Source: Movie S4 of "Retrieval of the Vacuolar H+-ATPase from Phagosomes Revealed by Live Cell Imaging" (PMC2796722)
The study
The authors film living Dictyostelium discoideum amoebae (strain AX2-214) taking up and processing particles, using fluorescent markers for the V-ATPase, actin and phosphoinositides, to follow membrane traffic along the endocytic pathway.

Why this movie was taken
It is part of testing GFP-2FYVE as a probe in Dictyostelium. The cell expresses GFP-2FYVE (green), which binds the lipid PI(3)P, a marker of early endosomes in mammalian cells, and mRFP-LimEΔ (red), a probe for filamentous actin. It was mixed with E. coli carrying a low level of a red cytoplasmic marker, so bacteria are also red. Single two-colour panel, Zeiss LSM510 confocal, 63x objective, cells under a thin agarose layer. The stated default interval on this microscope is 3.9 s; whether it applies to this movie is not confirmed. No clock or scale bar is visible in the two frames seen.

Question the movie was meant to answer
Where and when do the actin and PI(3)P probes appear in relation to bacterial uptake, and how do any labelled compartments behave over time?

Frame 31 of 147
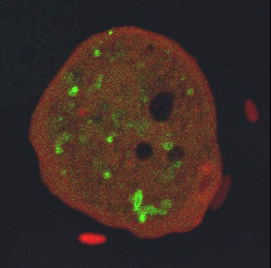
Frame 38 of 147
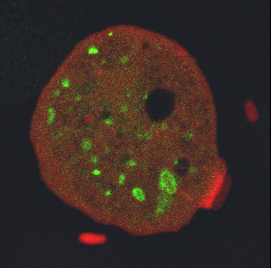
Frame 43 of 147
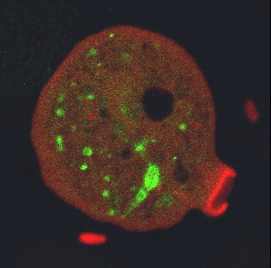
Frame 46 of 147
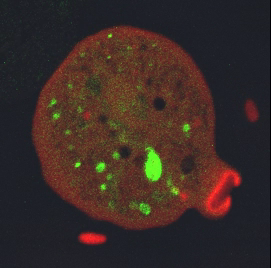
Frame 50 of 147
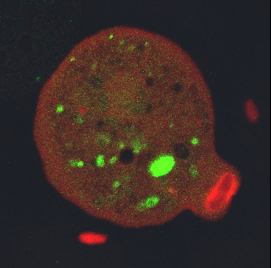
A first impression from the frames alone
Two contractile-vacuole-like sites discharge in strict alternation with a steady period. Seen, combining the contact sheets with timings in my notes: the central site empties near frames 33, 61, 90 and 125, and the upper site near 45, 73, 109 and 139-141. The order never breaks over these eight events. Each site repeats about every 28-36 frames (roughly 2 min at the unconfirmed interval), and the other empties 12-19 frames later. My notes treated these as separate events. Established: Dictyostelium bladders fill and discharge repeatedly and can be joined by tubules. Inference: the sites may be coupled, with fluid or membrane passing to the other site after one discharges, or they may be independent oscillators with similar periods. The pattern was less clear before frame 31.

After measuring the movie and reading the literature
Two likely water-expelling vacuoles empty in turn
In one amoeba, two regions holding dark vacuoles that look like its water-expelling bladders took turns for eight main collapses in a row, each region repeating about every two minutes, but two earlier collapses broke the order and one cell cannot show whether the two are linked.

What could not be tested comes first: this cell has no contractile-vacuole marker, no depth series and only eight main discharges in the stated window, so a cause for the order cannot be established.

Seen: in one Dictyostelium cell, two regions, upper and central, hold vacuoles almost free of either colour. They enlarge over tens of frames, partly by merging with smaller dark vacuoles, then collapse within one to two frames. Central emptyings end at about 33, 61, 89 and 120, upper ones at 46, 74, 110 and 140. From frame 31, 8 of 8 main discharges alternate. Intervals average 30 frames (SD 3.2, n = 6), near two minutes at 3.9 s, which Figure 2B's times fit by eye.

The word 'strict' is too strong. Two bladders nearest the upper region empty in succession at 12 and 16-17, so 8 of 9 successive pairs alternate overall. The central phase drifts, 0.54, 0.42, 0.34, and gaps range from 10 to 21 frames. The event first read as 125 joins a main discharge at 120 to a small neighbour at 124.

Identity as contractile-vacuole bladders is inferred, on appearance, rapid collapse, refilling in nearly the same region, and agreement with published persistence of 101-118 s by DIC, though dajumin-labelled bladders lasted only 33.5 s. A neighbouring cell in Movie S3 shows one such collapse and refill, 1 of 5 other movies. Movie S12 shows V-ATPase bladder areas with tubules between them, where the authors note contractile-vacuole action. Alternation was shown in none of the five.

Coupling is untested beyond one simulation, which does not require it: independent oscillators with the measured jitter, started with one ahead, alternate through eight events in 74% of runs. A tighter phase test gave 11% or less, but its window was chosen afterwards. Fluid does not visibly jump to the other bladder at 33 or 46. Growth at the other site starts or quickens after 5 of 8 discharges and not after 3 of 8, and both sites fill together at 20-31. A shared network remains possible at about one in five.

In the passages read, the paper does not discuss these vacuoles in this movie. The nearest paper opened, PMC7262877, already reports repeated discharge and several bladders per cell. Only the order of two regions in one cell is left, a modest case of a known behaviour. Tens of cycles per cell with a marker, asking whether a delay at one site resets the other, would decide it.

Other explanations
1. Bulk fluid passes to the other bladder. Tested, not supported: at 46 the upper loses about 670 px while the central goes 86, 92, 102, 147; at 33 the upper goes 647, 685, 720, with slope 30.7 before and 21.5 px per frame after. Only 2 of 8 events had a sizeable steadily growing partner. Transfer out of plane is untested. <5%.
2. Shared network redirects inflow after a discharge. Growth at the other site starts or quickens after 5 of 8 main discharges (61: 19.6 to 34.9 px per frame; 89: 20.1 to 31.1; 120: 0 to 39.6; 74 and 110: central growth begins). Against, 3 of 8: slowed after 33, small change after 46 (11.5 to 15.4), none in the central box after 139 (a dark vacuole grows outside it near (172,164)). The upper holds 149 px before the central empties at 89, and both fill at 20-31. No null was run for growth onset. S12 shows tubules, in another cell. About 20-25%.
3. Signal or shared slow change. One long gap (89-110) delays the later events; one event only. About 5-10%, overlapping 2.
4. Focus change. Against: abrupt collapse while neighbours stay sharp. <5%.
5. Macropinosomes. Against: ringed with GFP-2FYVE and fragmenting in this strain. <3%.

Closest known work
Nearest: PMC7262877 (opened). Same: repeated filling and discharge, mean persistence 101 and 118 s in control strains by DIC, 7.2 bladders per cell in 5 min. Differs: cells in water; passages read give no order between sites. Left as new: only the turn-taking order of two regions for eight discharges in one cell.
PMC5012570 (opened): bladders and tubules at the substrate side, 2-4 um before discharge; no timing between sites in passages read.
PMC9344532 (opened): review of fill, expel and refill; no alternation in passages read.
PMC3315810: not in the open collection, unread.
Searches returned no paper on alternation between sites in Dictyostelium; alternation in Chlamydomonas is recalled from memory, unchecked.

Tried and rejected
Cross-correlation peaks (minimum -0.58 at -29, maximum 0.76 at +15 frames) reflect the shared period and are no evidence of coupling. Random-order chance of 4+4 alternation, 0.029, rejected as a null because a refilling site cannot discharge in arbitrary order. Bulk in-plane transfer not supported. A narrower simulation (alternation plus phases within 0.27-0.55) gave 11%, 6% and 2%; this runs against plain independence, but the window was chosen after seeing the data, so it is reported and not relied on.

